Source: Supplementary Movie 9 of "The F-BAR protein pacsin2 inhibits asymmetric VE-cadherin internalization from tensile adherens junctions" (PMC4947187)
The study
The authors image cultured monolayers of human umbilical vein endothelial cells (HUVECs) to study VE-cadherin-based junctions under actomyosin pulling. They focus on focal adherens junctions (FAJs), which appear as interrupted junction fragments oriented perpendicularly between neighbouring cells and are connected to radial F-actin bundles.

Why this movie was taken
To follow a marked pool of a junction protein. The HUVECs express α-catenin, a core component of the VE-cadherin complex, fused to Dendra2, which is green until 405 nm light switches it to red. A focused 405 nm confocal laser was aimed at one end of an FAJ, which the authors call its front (the side of stronger pulling; the opposite end is the trailing end). Green is unswitched α-catenin, red is switched α-catenin. Left panel: green channel in greyscale; middle: red channel in greyscale; right: merge. Frames labelled "before" precede switching; afterwards one frame per minute for 12 min, with a printed clock (min:s). Confocal, 63x objective; no scale bar given.

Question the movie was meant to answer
How do the switched and unswitched pools of α-catenin distribute within a remodelling junction over time?

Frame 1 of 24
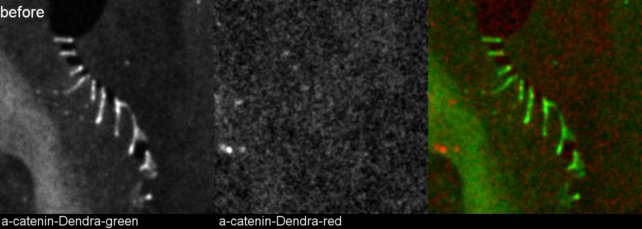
Two neighbouring endothelial cells are holding on to each other through a discontinuous, pulled-upon border. VE-cadherin molecules from each cell bind across that border, and inside the cells β-catenin links them to α-catenin, which binds F-actin and so passes actomyosin tension to the adhesion. In other work, force opens α-catenin and exposes binding sites for vinculin, which reinforces the actin link [PMC8729784]. Where radial actin bundles pull on the contact, the junction breaks into FAJs.

Here unswitched α-catenin is concentrated in a row of short, separate bars, many of them set across the general line of the border, as expected for FAJs under pull; some are joined by thinner, curved stretches. The dark spaces between bars, and the large dark area at one end of the row, are probably places where the cells have parted, though this marker alone cannot prove it. Diffuse signal in the cells is consistent with a cytosolic α-catenin pool that could supply the junction.

The junction carries almost no switched α-catenin: averaged over all the bars, that channel is only slightly above its surroundings, probably leak-through or a few molecules already switched. Strong signal that appears later can therefore be traced to the laser-targeted front, but very weak signal cannot. The few bright spots in that channel lie away from the border and are probably autofluorescent vesicles. The experiment can then test whether marked α-catenin stays put, moves along the FAJ or is replaced by unmarked protein.

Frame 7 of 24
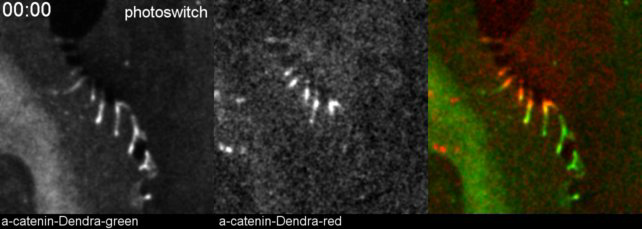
The laser has given the α-catenin at the fronts of several neighbouring FAJs its own label, while the junction itself has hardly changed. Switched α-catenin now fills the FAJ ends facing the upper-right cell, and unswitched protein dims at those same ends but persists toward the trailing ends. That loss is therefore mostly conversion, not disassembly. One FAJ carries weak switched signal further along its length, perhaps from spread of the light or early movement; this single time point cannot separate them.

The bars beside the large dark area lost nearly all their unswitched signal yet show little switched protein, so bleaching may have contributed there.

The upper-right cell also loses about half of its diffuse unswitched signal in a strip along the fronts, and the switched background is raised in that same strip. Freely soluble α-catenin would spread out of so narrow a strip within seconds. Either this image was taken almost immediately after the laser, or part of the diffuse pool moves slowly, for instance α-catenin bound to cadherin in the plasma membrane; the next minute can separate these. From here, new unswitched signal at the fronts would mean fresh α-catenin is arriving.

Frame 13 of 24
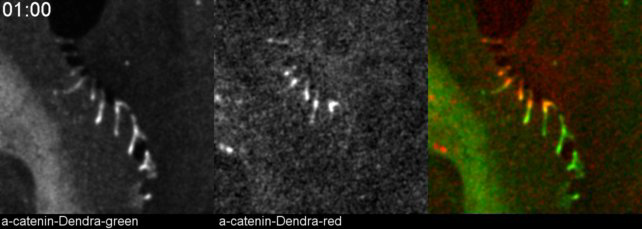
The switched α-catenin stays where it was made, so over this minute the junctional pool behaves as a retained population, not a freely mobile one. Each marked patch still sits at the front of its own FAJ, with no clear advance toward the trailing end. Free cytosolic protein would disperse from spots this small within seconds, so most of this α-catenin is probably held in VE-cadherin–catenin complexes, with actin binding perhaps helping to anchor it. The uppermost patch looks more broken up, but the signal is too noisy to call that fragmentation.

The weak switched signal further along one FAJ has not advanced either, which favours stray 405 nm light over early movement.

The strip of the upper-right cell beside the fronts is still short of unswitched α-catenin, having regained only about a tenth of what it lost, and it keeps most of its raised switched background. A freely diffusing pool would have evened out by now, so much of the diffuse signal there is probably slow, membrane-bound α-catenin rather than cytosol. The targeted fronts show no convincing refill, and the FAJs keep their arrangement, so substantial exchange or remodelling must take longer than a minute here.

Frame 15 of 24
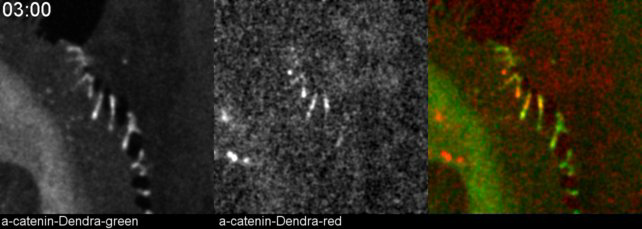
The FAJs have begun to move and remodel, and unswitched α-catenin is returning to their fronts. In the left central FAJ, unswitched signal at the front end roughly doubles between 1 and 3 min while marked protein remains there, so fresh complexes are joining among retained ones. The right central FAJ slides toward its front by about a sixth of its length, its trailing end following.

In the left FAJ the weak marked signal at the tail strengthens by 2 min, so marked protein now runs along most of the bar; some rearward carriage is possible, but the noise and the tail signal present since switching leave this open. The right FAJ's marked segment does not lengthen. It looks like a streak because the marked hook beside it is gone: the FAJ straightens as its link to its neighbour disappears, consistent with changing tension.

Beside the large gap, unswitched α-catenin clearly returns to the bars while their weak marked signal becomes diffuse. The small spaces between those bars narrow, yet the large gap begins to widen as the lower-left cell's edge draws back, and spaces at the opposite end of the row become more distinct. The contact is re-forming in one place and being pulled apart in others.

One compact marked spot now has little unswitched signal: possibly a detached cluster or vesicle.

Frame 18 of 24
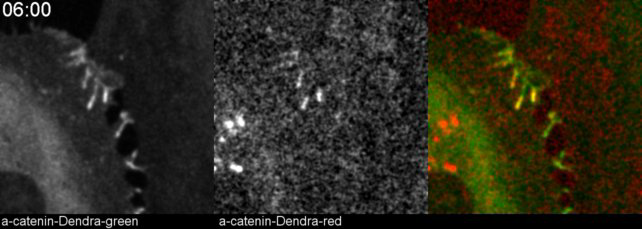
The FAJs are turning over directionally rather than mixing in place. In the central FAJ nearer the open spaces, the unmarked trailing part disappears between 4 and 5 min while the marked segment persists, so switched α-catenin now fills most of a much shorter bar. Its trailing end has retreated by nearly the bar's original length, whereas the marked segment has shifted far less, and toward the front. In its neighbour, marked protein sits toward the trailing end, with unswitched protein ahead of it. This supports fresh complexes adding at the front as older ones are lost behind, although some rearward carriage with actin remains possible there.

The large gap opens further as the lower-left cell withdraws its edge, until by 6 min the gap runs along the whole visible upper margin of that cell. Ruffles still work along this edge, and next to the uppermost FAJs one pushes back into the gap by 6 min. A faint sheet of unswitched α-catenin also spans spaces among the upper FAJs by then. Lamellipodia are probably re-closing the contact there and supplying unmarked complexes. Farther along, the holes widen, so that stretch still appears to be under pull.

The compact marked spot is gone by 4 min, having dispersed, bleached or left focus; its identity remains unknown.

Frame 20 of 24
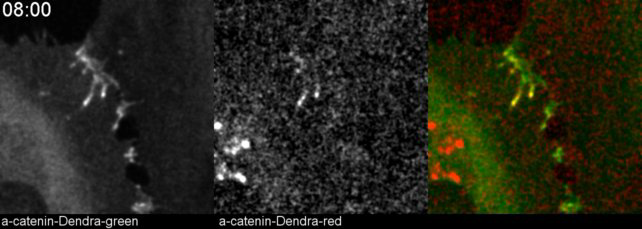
The contact is now re-closing next to the central FAJs, and each of these FAJs has its marked α-catenin at the rear and mostly unswitched protein ahead. In the right one the marked segment shrinks to a spot at the trailing tip, which holds its position while unmarked protein replaces the part just ahead of it. In the left one the marked streak still fills about the rear half and draws slightly frontward with the tail. Neither mark moves rearward, which favours fresh complexes adding at the front over rearward carriage, with old complexes probably lost from the tail; in other HUVEC work, asymmetric junctions turn over through internalization events as they move [PMC8110786]. The adjacent upper FAJ shrinks by 8 min and takes most of its marked signal with it.

By 7 min the hole beside these FAJs has closed and a curved strand of unswitched α-catenin bridges it, though the strand thins again by 8 min. The smallest far hole also closes beneath a patch of new unswitched signal, while two larger holes persist, so opening and closing go on side by side. Beside the large gap, the ruffled edge has drawn back, leaving spikes, so protrusion and pulling still alternate along this border.

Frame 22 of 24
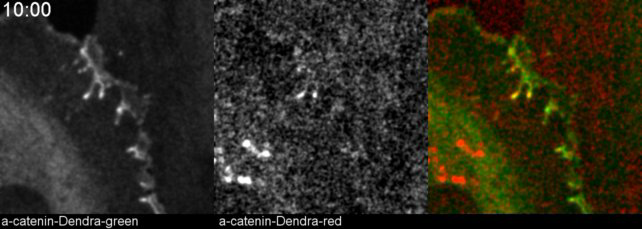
The cells are now re-closing their contact along much of its length. At 9 min a sheet of unswitched α-catenin spreads from the FAJ beside the upper persisting hole. By 10 min the sheet has faded into a patchy strand toward the upper-right cell, and both larger holes have essentially closed, leaving short bars linked by a fainter border. In other endothelial monolayers, Arp2/3-driven lamellipodia close such gaps and form transient VE-cadherin plaques where membranes overlap; that is probably what happens here, with unmarked complexes supplying the new contact. The lower-left cell also advances far into the large gap by 10 min, reversing its recent withdrawal.

In the central FAJs, switched α-catenin remains at the trailing tips. The left marked streak shortens to a compact remnant by 9 min as the bar's tail draws in slightly, supporting loss of older complexes from behind. The other marked tip barely changes, so the oldest complexes can persist even while the neighbouring border is rebuilt within two minutes.

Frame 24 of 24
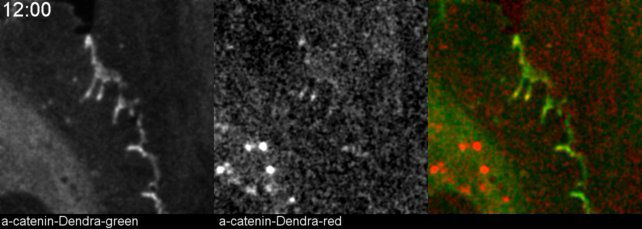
The re-closed contact is now consolidating: the cells gather loose, overlapping adhesions into a thin, more continuous junction, though the stretch beside the central FAJs is still patchy. Beside the large gap, the looped sheet of unswitched α-catenin condenses by 12 min into one narrow strand with a bright end, and the gap itself narrows. Overlapping lamellipodia are probably retracting while their cadherin complexes cluster and couple to actin. Several FAJs remain as side bars off this line, so some pulling sites probably survive gap closure.

In the two central FAJs, the trailing tips hold position. The left tip dims in both α-catenin pools, which suggests complexes are leaving the tail, although bleaching may contribute. The right tip dims much less, and its small loss of marked signal is no larger than the overall change in brightness of that channel.

In the newly closed stretch beside the central FAJs, marked protein is not detectable, so unmarked α-catenin predominates there. Weak marked signal does persist at the strand's bright end beside the large gap, where bars were targeted, so some old complexes may be built into it. A faint trace on a side bar far from the laser strip may be leak-through.

The bright spots in the lower-left cell rearrange every minute without matching unswitched signal, supporting mobile autofluorescent vesicles.

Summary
VE-cadherin complexes couple the two endothelial cells, and α-catenin links those complexes to pulling actin. The FAJs exchange α-catenin directionally while the cells reopen and reseal their contact. After switching, marked α-catenin stayed at the FAJ fronts through 1 min, so most was probably held in complexes; a marked strip of diffuse signal beside the fronts also persisted, so much of that pool was probably membrane-bound. From 2 to 3 min unswitched protein returned to the fronts and the FAJs began to move. By 6 min a central FAJ had lost its unmarked tail and kept its marked segment, leaving an old front as the new tail. By 8 min unmarked protein lay ahead of the marks in both central FAJs. Meanwhile holes opened farther along the border, and from 3 to 8 min the large gap widened as the lower-left cell's edge withdrew. From 7 to 10 min sheets and strands of unswitched α-catenin bridged the holes, probably where lamellipodia overlapped, and by 10 min that cell edge had advanced again. By 12 min the adhesions had condensed into a thinner, more continuous border and the large gap had narrowed. Weak marked signal remained in the central tips and at the strand's end beside the gap.

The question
The two pools do not mix evenly. Switched α-catenin begins at the front (frames 7 and 13), then comes to occupy the trailing end, while unswitched protein forms the stretch ahead (frames 18 and 20). This is clearest in the right central FAJ: its tail retreated by nearly the bar's original length, while the marked segment shifted less than a third as far and in the frontward direction. Old front became new tail without travelling rearward. In the left FAJ, weak marked signal lay at the tail from the start and strengthened at 2 min, so some rearward carriage cannot be excluded. The pattern favours new complexes adding at the front and old ones leaving behind. The authors' companion bleaching movie agrees: signal in a bleached front region recovers about half its loss within about 30 s, whereas a bleached trailing end stays faint. The movie answers where the pools go fairly clearly for two FAJs, but how only partly: junctions move between one-minute frames, and the switched channel grows noisier and changes brightness, so late dimming (frame 24) is hard to measure. Uptake of complexes at the tail is not seen here; in other HUVEC work, asymmetric junctions turn over through internalization events [PMC8110786].

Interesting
1. Marked tips persist for minutes while the adjacent border reseals within one or two. Perhaps tension or membrane curvature stabilises old complexes. Persistence is clear in two FAJs; the cause is a guess. Tip lifetimes could be compared after acute myosin inhibition or endocytosis block.

2. Side bars remain off the resealed line at 12 min, so pulling sites may outlast gap closure and seed later openings. I am moderately sure they persist, unsure of their function. Longer imaging with F-actin and vinculin markers, plus laser-cutting the attached bundles, would test this.

3. Bright switched-channel spots in the lower-left cell increase from about two or three in the first minutes to five or six by 5 min and about ten by 11 min, though the channel's rising brightness exaggerates this. Some preceded switching and they lack matching unswitched signal, so mobile autofluorescent vesicles are likeliest; 405 nm stress or internalised junction protein is less likely. Illuminated cells without Dendra2, unilluminated controls, and lysosome and VE-cadherin-uptake labels would separate these.

